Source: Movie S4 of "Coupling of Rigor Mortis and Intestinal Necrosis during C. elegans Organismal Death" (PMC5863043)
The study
The authors kill young adult C. elegans with a lethal stress (the organic peroxide tBOOH, or heat), or watch worms dying of old age, and film what happens in the body wall muscles and the intestine during death.

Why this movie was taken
It is part of the calcium imaging. Young adult hermaphrodites of strain AQ2953 carry the calcium sensor GCaMP3 in body wall muscle (green, GFP filter; brighter when cytoplasmic calcium rises). The strain also expresses TagRFP in these muscles, but no red channel is evident in the frames supplied. Blue (DAPI filter) is autofluorescence from gut granules in the intestine; a rise in it is used as a marker of intestinal necrosis. Worms are exposed to tBOOH (14% in the standard assay). There is a single panel with several worms lying together; head and tail ends are not labelled. The movie covers 19 min of real time; the frame interval for this movie is not stated, and there is no printed clock or scale bar.

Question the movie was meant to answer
Do muscle calcium and intestinal blue fluorescence change while the worms die, and if so, when and where along the body does each change?

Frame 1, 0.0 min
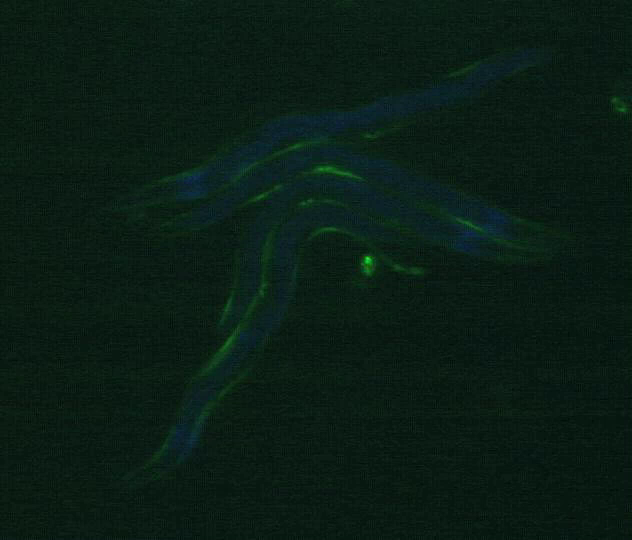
Two tissues are being followed as the worms die. Body wall muscle runs lengthwise in four strips beneath the skin and bends the body when motor neurons excite it. Calcium entering through the membrane and released from the sarcoplasmic reticulum drives contraction, and pumps then clear it so the muscle can relax. Inside lies the intestine, a tube of large cells packed with lysosome-like gut granules. In other work, their fluorescent anthranilates stay dim while the granules are intact and acidic, and brighten when necrosis ruptures them. tBOOH, an oxidant, tests whether muscle loses calcium control, whether the gut necroses, and in what order and place.

At this point neither failure is evident. GCaMP3 is low along most of the muscle, with brighter stretches in a few strips, including the inside of one worm's bend, where local contraction would raise calcium; sensor level or muscle overlap could also contribute. Intestinal autofluorescence is faint along the trunks and slightly stronger near one end of several worms, probably the anterior intestine, next to a tapering region without gut signal. This is baseline unevenness, not yet a wave. The small GCaMP-bright bodies outside the adults are probably embryos expressing the transgene.

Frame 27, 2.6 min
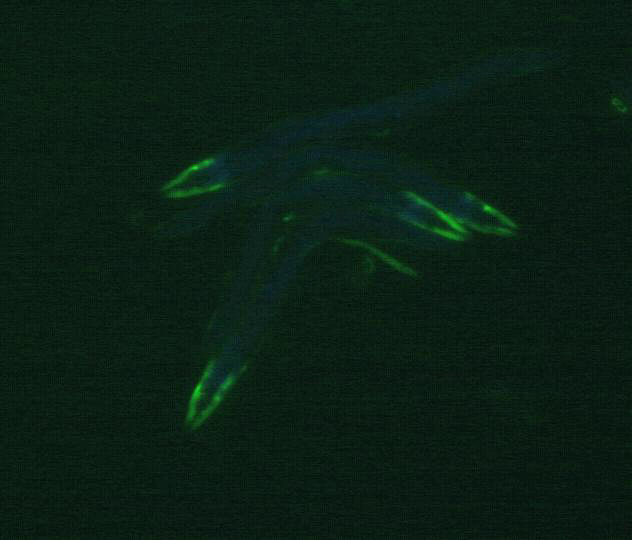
The worms are losing normal movement, and their muscles are now failing from one end. During the first minute or so, GCaMP3 fades along most of the trunk strips as the bodies straighten, consistent with motor drive waning. Then, between about 1.3 and 1.7 min, calcium rises in the body wall muscle at one tapered end of four adults. These ends lie just beyond the brighter intestinal end, so they are probably the heads. By 2.6 min the signal is stronger and reaches further back, while the opposite ends mostly show no such rise.

The heads also draw back and blunt, and the upper worm, whose tail is in view, is about a tenth shorter than at 1.4 min. The calcium is therefore probably driving sustained contraction rather than a bending cycle. Oxidant damage may be opening calcium entry or starving the pumps of ATP; early exposure around the mouth could explain the head-first start. One slender strip beside the lower worm, probably a small larva, straightened and brightened by about 0.6 min, before any adult head, and is now dimming; a smaller body may simply be reached by tBOOH sooner.

Intestinal autofluorescence has not risen, so muscle failure precedes visible gut necrosis.

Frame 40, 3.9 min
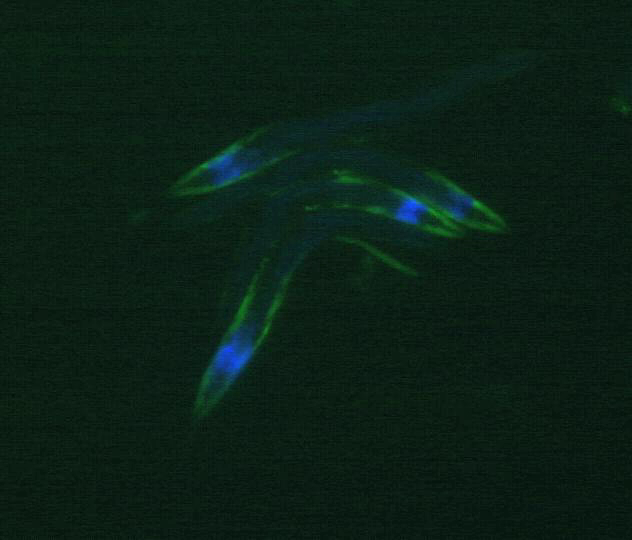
The intestine is now starting to necrose, from its front end, while muscle calcium failure sweeps tailward ahead of it. Gut-granule fluorescence rises first in one worm, by about 3.2 min, and by 3.9 min the anteriormost intestine is bright in all four, at differing strength. In the two most advanced it is already spreading backward. Granules are probably rupturing in the first intestinal cells; in other work, gut calcium rises from front to back as tBOOH kills worms, spread needs a gap-junction protein between gut cells, and calcium-activated proteases damage the granules (PMC3720247), though gut calcium is not reported here.

In each worm, the muscle front passed these gut cells before they brightened. In the leading worm it has since advanced roughly a quarter of a body length. The heads draw back slightly further, and the upper worm's still-dim tail starts to be pulled in, leaving the body about 15% shorter than at 1.4 min; contraction at the front is shortening the whole animal. GCaMP3 now dims at the head tips, so the rise is a travelling wave; calcium may be falling there, or dying muscle may be leaking or acidifying the sensor. The order fits muscle failure triggering gut necrosis, perhaps because the shortening head presses the pharynx into the first gut cells, but also a shared head-to-tail spread of oxidant damage.

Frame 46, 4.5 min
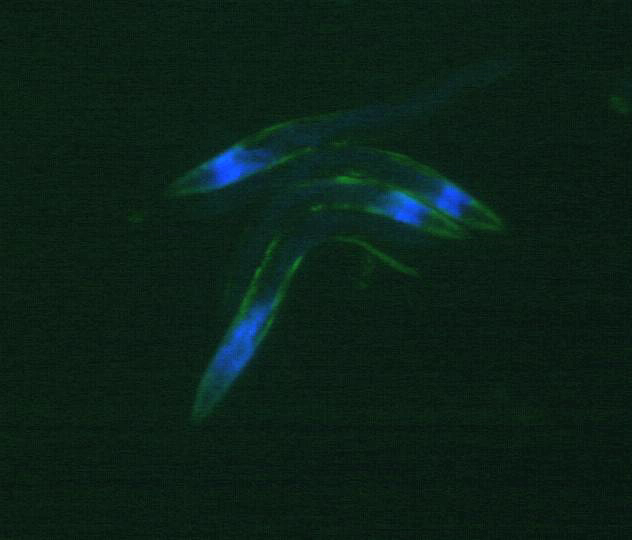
Necrosis is now spreading from the first intestinal cells into those behind them. In the worm with the longest lit stretch, the gut-granule front moves tailward past another stretch of trunk. In one of the two adjacent heads, a paler zone appears behind the bright anterior gut by 4.5 min, probably the next cells starting to lose their granules. The other adjacent worm and the upper worm, which lagged at 3.9 min, brighten strongly, so their anterior intestines are catching up.

The muscle calcium wave still leads in all four, but at different rates. It runs quickly along the upper and lagging worms, while in the worm with the paler gut zone it barely moves as the gut front closes in. That unequal gap suggests gut necrosis can propagate through the intestine itself, probably via gap junctions, rather than following muscle in lockstep.

The contraction keeps shortening the body as the muscle wave moves back: the upper worm's tail is pulled in while its head hardly moves, leaving it about 20% shorter than at 1.4 min, although tail GCaMP3 is still low. Head muscle GCaMP3 dims further. The faint blue-channel haze in the most advanced worm's head may be released granule contents, or just glow from the bright gut.

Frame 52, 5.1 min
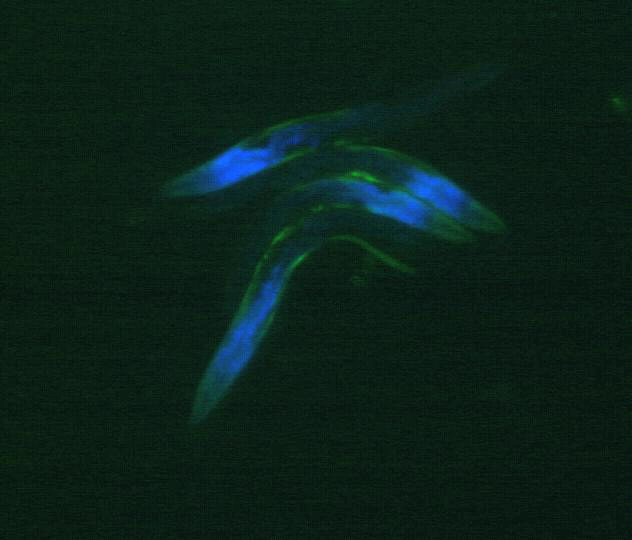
Necrosis is recruiting the intestine tailward in steps, probably cell by cell. Gut-granule fluorescence extends back in all four worms, with a stepped, slanting front. In the upper worm, a weaker block behind the bright anterior gut strengthens gradually, while in the inner of the two adjacent worms, the gut behind the front brightens quite abruptly between 4.5 and 5.1 min, first along one side. The intestine is built largely of paired cells, so neighbours crossing a rupture threshold at different times would give this pattern, as would a calcium signal relayed through gap junctions.

Muscle calcium still leads. It reaches the bend of the lower worm and gains more than a tenth of a body length in the upper worm, but its front moves little in the two adjacent worms, where the gut is closing the gap. This further weakens strict muscle-gut lockstep. Muscle GCaMP3 fades beside parts of the already lit gut, keeping the high-calcium zone near the front.

The heads begin to move outward again, in worms pointing different ways, while the upper worm's length stops falling: the front probably loses contraction as muscle further back gains it. Blue fluorescence now hazes the heads more widely, making leaked granule contents more plausible, though glow from the brighter gut remains possible. Tails stay dim.

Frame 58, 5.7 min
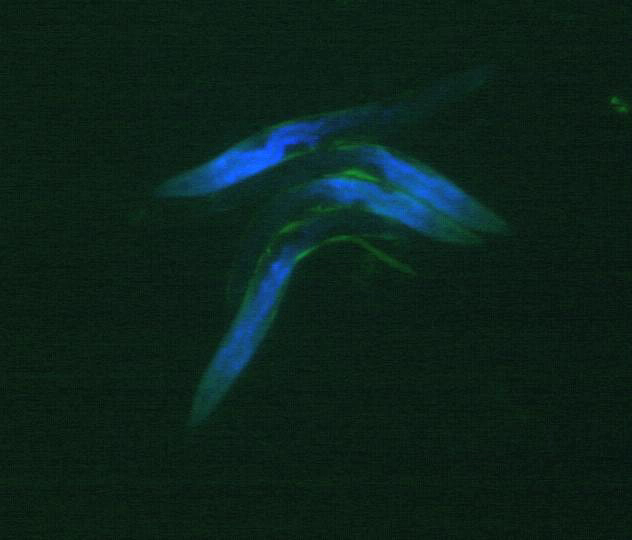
Necrosis continues to spread tailward through all four intestines, while the heads go on giving up some of their contraction. In the outer of the two adjacent worms, the gut-granule front almost catches the end of the bright muscle, which has barely advanced; that again favours a signal relayed within the gut. In the upper worm, the weaker second block now matches the first, as if cells that began losing granules are finishing, and in the lower worm the front reaches the bend.

All four head tips keep moving outward while their muscle strips stay dim. Because the heads point in different directions, drift of the whole group cannot explain it; contraction is probably being lost there as calcium falls or muscle runs down, although the upper worm keeps a constant length as its tail shifts the same way, so sliding may contribute in that animal.

In the adjacent and lower worms, anterior gut fluorescence becomes softer and spreads toward the body wall and head, strengthening the case for released granule contents diffusing. A diffuse GFP-filter signal appears across the same lit stretches, at the same time as the blue and not at the muscle front, so it probably reports the necrotic tissue rather than muscle calcium. Faint GCaMP3 streaks farther back in the lower and inner worms may mark posterior muscle beginning to fail.

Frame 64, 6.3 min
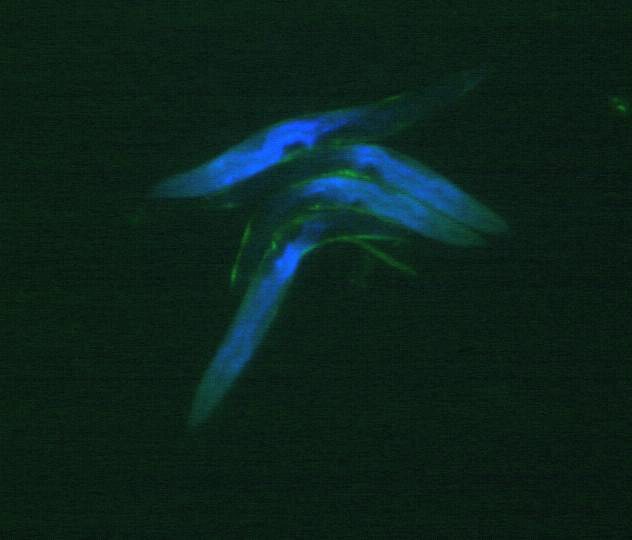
Posterior muscle is now losing calcium control in all four worms while the midgut is still necrosing. GCaMP3 rises along a tail-end strip in the inner adjacent worm, faint at 6.0 min and clear by 6.3, with short stretches in the outer and upper worms. In the lower worm the strip is bright by 6.0 min and runs on from the anterior zone around the bend, so there the wave is simply continuing tailward. In the others, dimmer muscle between the tail strips and the anterior zone suggests the wave skips ahead or starts separately near the tail, perhaps where oxidant entered posteriorly; strips out of focus could also make it look patchy. The inner tail draws in as its strip brightens, so the posterior muscle is probably contracting.

Necrosis keeps moving tailward. The outer worm's front block brightens sharply, and in the lower worm the cells at the bend intensify as those beyond begin. Gut ahead of these fronts, toward the heads, is paler and more diffuse, consistent with released granule contents spreading out.

The dark notches beside the gut persist as the surrounding gut brightens. They may therefore be gonad or eggs, making the stepped fronts weaker evidence for cell-by-cell recruitment.

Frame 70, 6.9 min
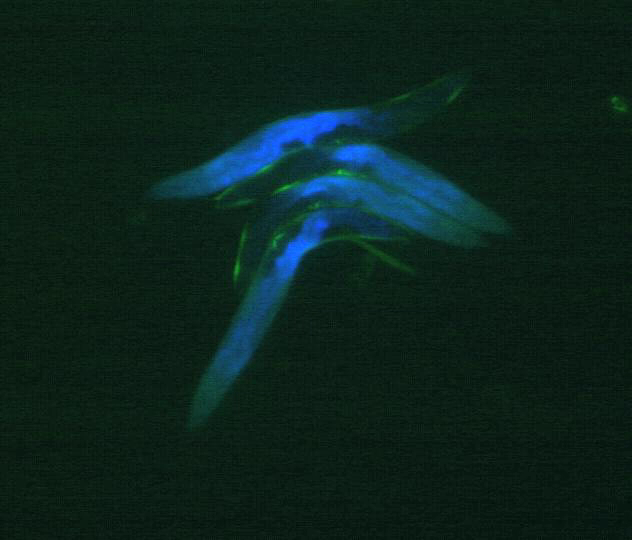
The tail muscles are now contracting as their calcium rises, finishing a shortening that began at the head. In the upper worm, two tail strips brighten and the tail tip draws further in while the head extends only slightly, bringing the body to about 76% of its 1.4 min length; sliding alone would not explain that. The outer tail draws in too as its strips strengthen. The upper tail had, however, been pulled in for about three minutes before its own GCaMP3 rose, so most of its movement came from contraction further forward, and only this last part can be credited to tail muscle.

Tail strips also strengthen in the inner worm, while much of the muscle between them and the gut front remains dim. In the upper worm the gap is closing: by 6.9 min one edge is lit in stretches from near the gut front to the tail. A separate posterior start is therefore possible, but a wave that skipped a few cells fits as well.

Necrosis advances unequally. In the lower worm, gut cells past the bend begin weakly and are bright by 6.9 min, while a fainter rise reaches well into the posterior trunk, either early granule failure or released contents. The outer front moves furthest; the upper and inner fronts gain only about 3% of a body length each. A second dark notch is outlined beside the upper worm's newly lit gut as the first persists, supporting overlying gonad or eggs.

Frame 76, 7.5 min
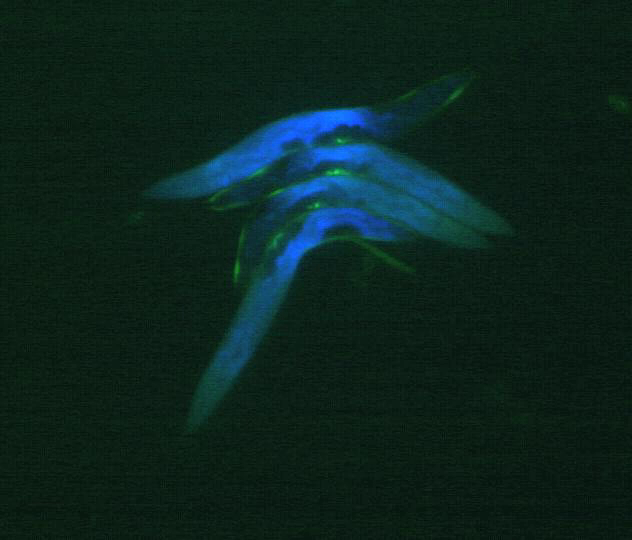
The posterior intestine is now failing, fastest in the lower worm. There, gut-granule fluorescence beyond the bend strengthens along almost the whole posterior trunk within half a minute, rather than crossing it behind one sharp edge. The faint rise seen earlier was therefore probably early granule failure, since it intensified in place. Many cells reaching rupture together could reflect a fast gap-junction relay, or oxidant already present throughout.

The upper front almost stalls, with a weak zone ahead of it. The next outer-worm gut segment brightens mainly after 7.2 min, while the inner worm's advance is modest. The gut curves around another dark notch in the lower worm, again fitting gonad or eggs.

Small GCaMP-bright spots at midbody also strengthen in the upper, outer and inner worms, each beside that worm's dark notch. Their position suggests vulval muscle losing calcium control, though embryos are possible. Tail muscle calcium stays high in the upper and outer worms and begins to slip in the inner. Shortening has reached its limit: the upper worm's length stops falling at about three quarters of its 1.4 min value and starts to recover, while the heads hardly move.

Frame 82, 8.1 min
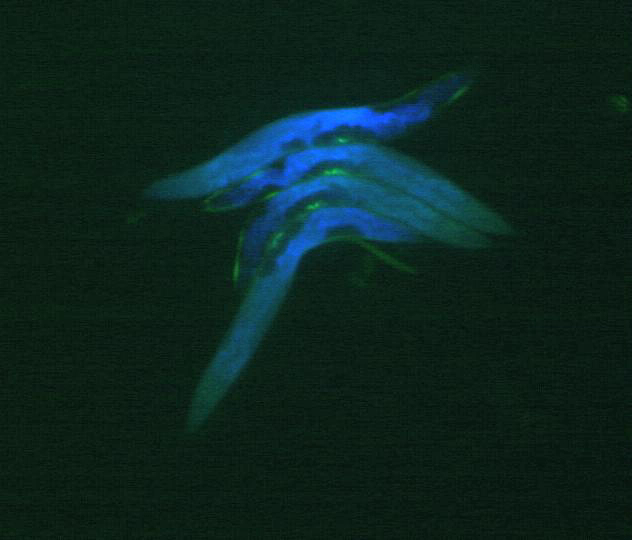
Necrosis is now reaching the posterior intestine of the upper and outer worms, in bursts rather than at a steady pace. In the outer worm, gut cells beside the midbody notch brighten abruptly by 7.8 min, and a patchy stretch toward the tail follows by 8.1. In the upper worm, the front, nearly stalled until 7.5 min, moves again by 7.8, and much of the hind gut is brighter in the next image, by 8.1. Images are about 18 s apart, so the order of cells within each jump is not resolved. As in the lower worm, many cells were probably already close to granule rupture and were tipped over together, perhaps by a gap-junction relay. The inner worm's hind gut rises more evenly and remains dimmer.

Tail muscle had lost calcium control well before these cells lit, yet no gut front starts at the tail. Local muscle calcium therefore does not quickly trigger necrosis beside it; in other work, gut necrosis induced at the tail also failed to spread forward (PMC3720247). GCaMP3 is now fading in the upper and inner tails, and the upper and outer tail tips begin to move outward, echoing the earlier head decline and re-extension. Older necrotic gut pales toward the heads, probably as released fluorophore disperses.

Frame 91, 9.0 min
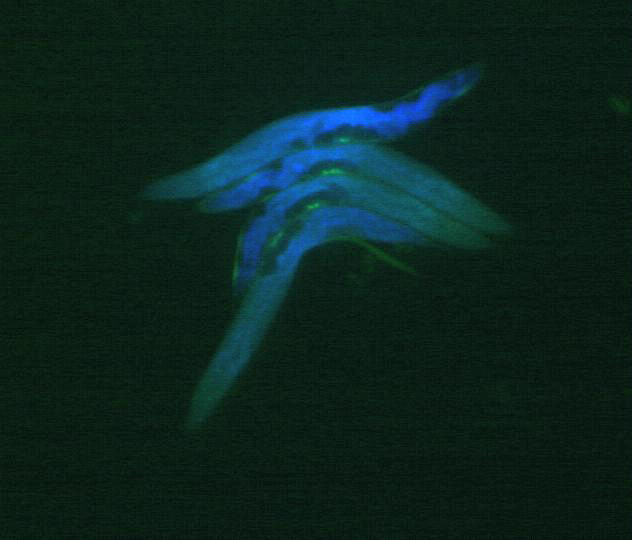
Necrosis is completing its run through the hind gut, and the tail muscles go on giving up the contraction they developed earlier. In the upper worm, gut-granule fluorescence moves tailward cell group by cell group, nearing the tail tip by 9.0 min. The outer worm's last gut segment fills in mostly by 8.7, and the inner worm's brightens in place more gradually. The lower worm, first to light its hind gut, is already paling there.

The upper tail slides outward while its head moves much less, bringing the body back to about 82% of its 1.4 min length, and tail GCaMP3 fades in the upper and outer worms, so these tails are probably relengthening as muscle runs down, as the heads did. The inner tail keeps a thinner GCaMP3 strip. Muscle calcium thus peaks and declines before or as neighbouring gut lights.

The lower worm's notch at the bend partly fills with blue fluorescence, reaching about half the brightness of the gut beside it, probably as released granule contents enter the neighbouring tissue. Midbody GCaMP3 spots outlast the tail strips; vulval muscle may be losing calcium later.

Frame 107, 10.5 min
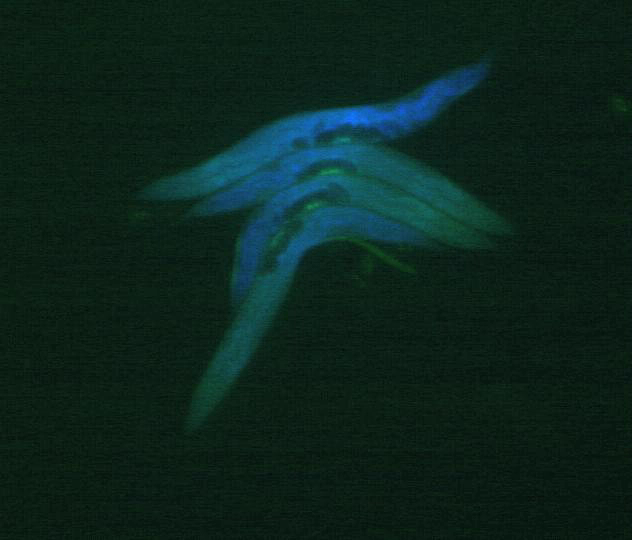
The necrosis wave has run its course: no new gut-granule front appears, and released fluorophore is now probably dispersing or fading. Hind-gut fluorescence pales in the upper, outer and inner worms. The sharp, sinuous gut outline in the upper and outer worms softens and spreads toward the body wall, as expected if dead intestinal cells no longer confine their contents, although bleaching may add to the fading.

The tails are still relengthening as their muscle runs down. The inner worm's remaining GCaMP3 strip fades, and the upper, outer and inner tails extend steadily while their heads barely move, so sliding is an unlikely cause. Lost calcium drive or energy probably lets internal pressure and the elastic cuticle stretch the tissue back.

Midbody GCaMP3 spots persist, with some dimming, so the probable vulval muscles recover or fail more slowly. Dark midbody tissue also remains clearly outlined, including in the lower worm, so its earlier filling was at most partial; eggs or gonad may exclude gut contents.

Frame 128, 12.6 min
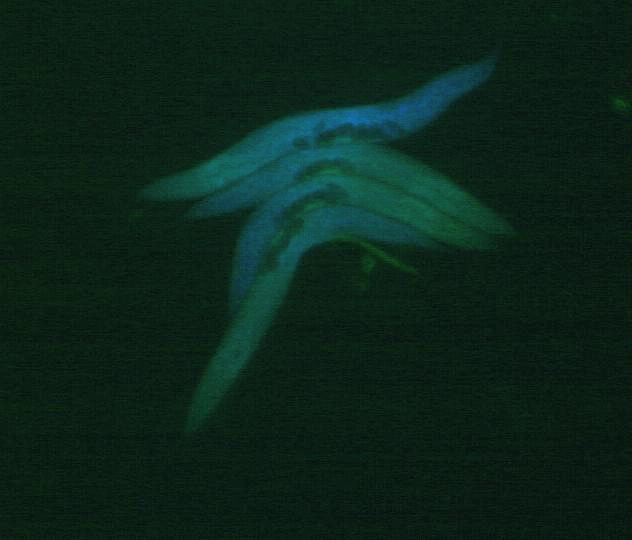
The dead tissues are now running down and mixing rather than failing in new places. Gut-granule fluorescence falls by about a quarter across the four worms. In the upper worm's hind gut, the last intestine with a clear outline, it smooths until the tube nearly merges with the body around it, as expected if necrotic cells keep losing their contents, though bleaching could contribute.

The diffuse GFP-filter signal stays level and only looks more prominent, because the blue over it is fading. It rose along each body as the gut there necrosed and has changed little since about 9.5 min, and it fills the body width instead of following muscle strips, so it is not a second calcium wave. Arriving with granule rupture but outlasting the blue, it cannot be spillover from the blue alone. Green-emitting material from dead gut could explain it, as could GCaMP3 leaking from muscle that dies alongside.

The midbody GCaMP3 spots dim gradually, so the probable vulval muscles are running down too, only later. The upper tail lengthens slightly further while its head stays put. The upper worm's dark midbody tissue now shows a scalloped edge, favouring a row of eggs that excludes gut contents.

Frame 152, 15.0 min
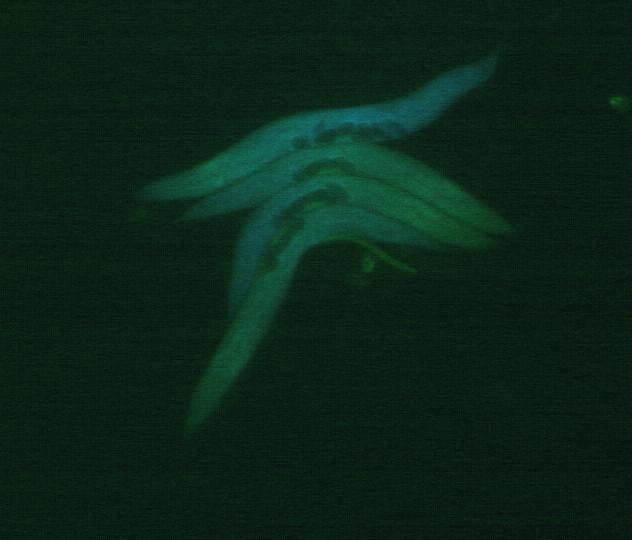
The corpses are still running down, with no new calcium wave or necrosis front. Released gut fluorophore keeps fading in all four worms, by more than a quarter since 12.6 min. The hind gut of the upper worm, among the last to necrose, now pales clearly, while the head halves, which died first, retain least blue signal. Time since granule rupture therefore probably sets how far the fading has gone, through dilution, chemical breakdown or bleaching after release.

The diffuse GFP-filter signal is essentially unchanged along heads and trunks; it becomes more conspicuous tailward only as the blue there fades. A signal this stable, while the gut fluorophore drains away, comes from something that neither disperses nor bleaches as quickly: leaked GCaMP3 or green-emitting material in dead tissue. Neither can be separated here.

Midbody GCaMP3 spots sink toward this background, so the probable vulval muscles are nearly spent. Body lengths have almost settled, so passive recoil is nearly over. The scalloped midbody tissue stays dark, as expected if eggshells exclude the diffusing material.

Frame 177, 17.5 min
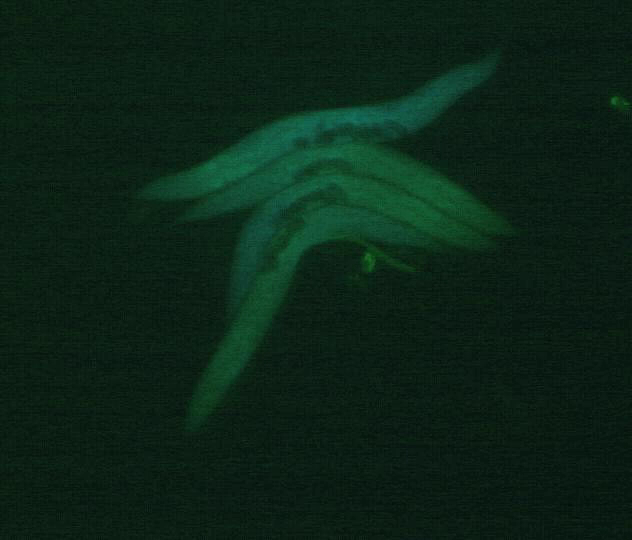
The adults show no new muscle calcium wave or gut necrosis; released gut fluorophore is simply running out. Blue signal fades in all four, and the upper worm's hind gut, the strongest remnant, loses much of its contrast with the rest of its body. This continued loss from the last-necrosed region fits decay or dilution after granule rupture, with bleaching still possible. The diffuse GFP-filter signal stays level, as it has since the hind guts finished necrosing, so its source is neither accumulating nor being lost. Body shape barely changes, so passive recoil is nearly finished.

The probable embryos behave differently. The isolated one dims and brightens from image to image, as it has since the start, and its bright muscle shifts within the outline. The one beside the lower worm, bright at first and dim for much of the movie, changes shape and is brighter again by 17.5 min, while neighbouring corpses stay steady. They may still be alive, with muscle calcium pulsing as they twitch inside an eggshell whose permeability barrier keeps out most small molecules (PMC5603424) and may slow tBOOH; turning in and out of focus could also contribute. The dark, scalloped midbody tissue still excludes the diffuse signal, consistent with similarly sealed eggs inside the adults.

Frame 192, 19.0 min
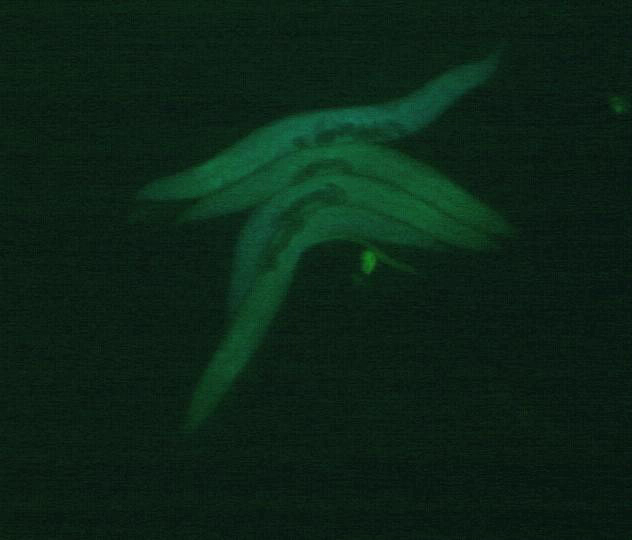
The four adults have reached an end state: no muscle calcium wave or gut necrosis restarts, and their posture holds. Released gut fluorophore falls a little further, so even the upper worm's late-dying hind gut now keeps only slightly more of it than the other bodies. The diffuse GFP-filter signal stays level, as expected of inert contents in a corpse.

Only the probable embryos still change. The one beside the lower worm goes from a patchy outline to a compact, evenly bright body and stays bright. It had looked nearly as compact, and somewhat brighter, at the start, so this may be a turn back into focus as readily as a sustained muscle calcium rise from tBOOH finally entering. The isolated one still flickers, favouring continued twitching.

Over the whole movie, muscle calcium rose first, from the head, and later near the tail; the body shortened as that wave advanced and then re-extended, head first. Gut necrosis followed from the anterior intestine backward. Muscle failure thus came first, but since the gaps varied and tail muscle calcium started no local gut front, it is not shown to cause the necrosis; relay within the gut remains likely.

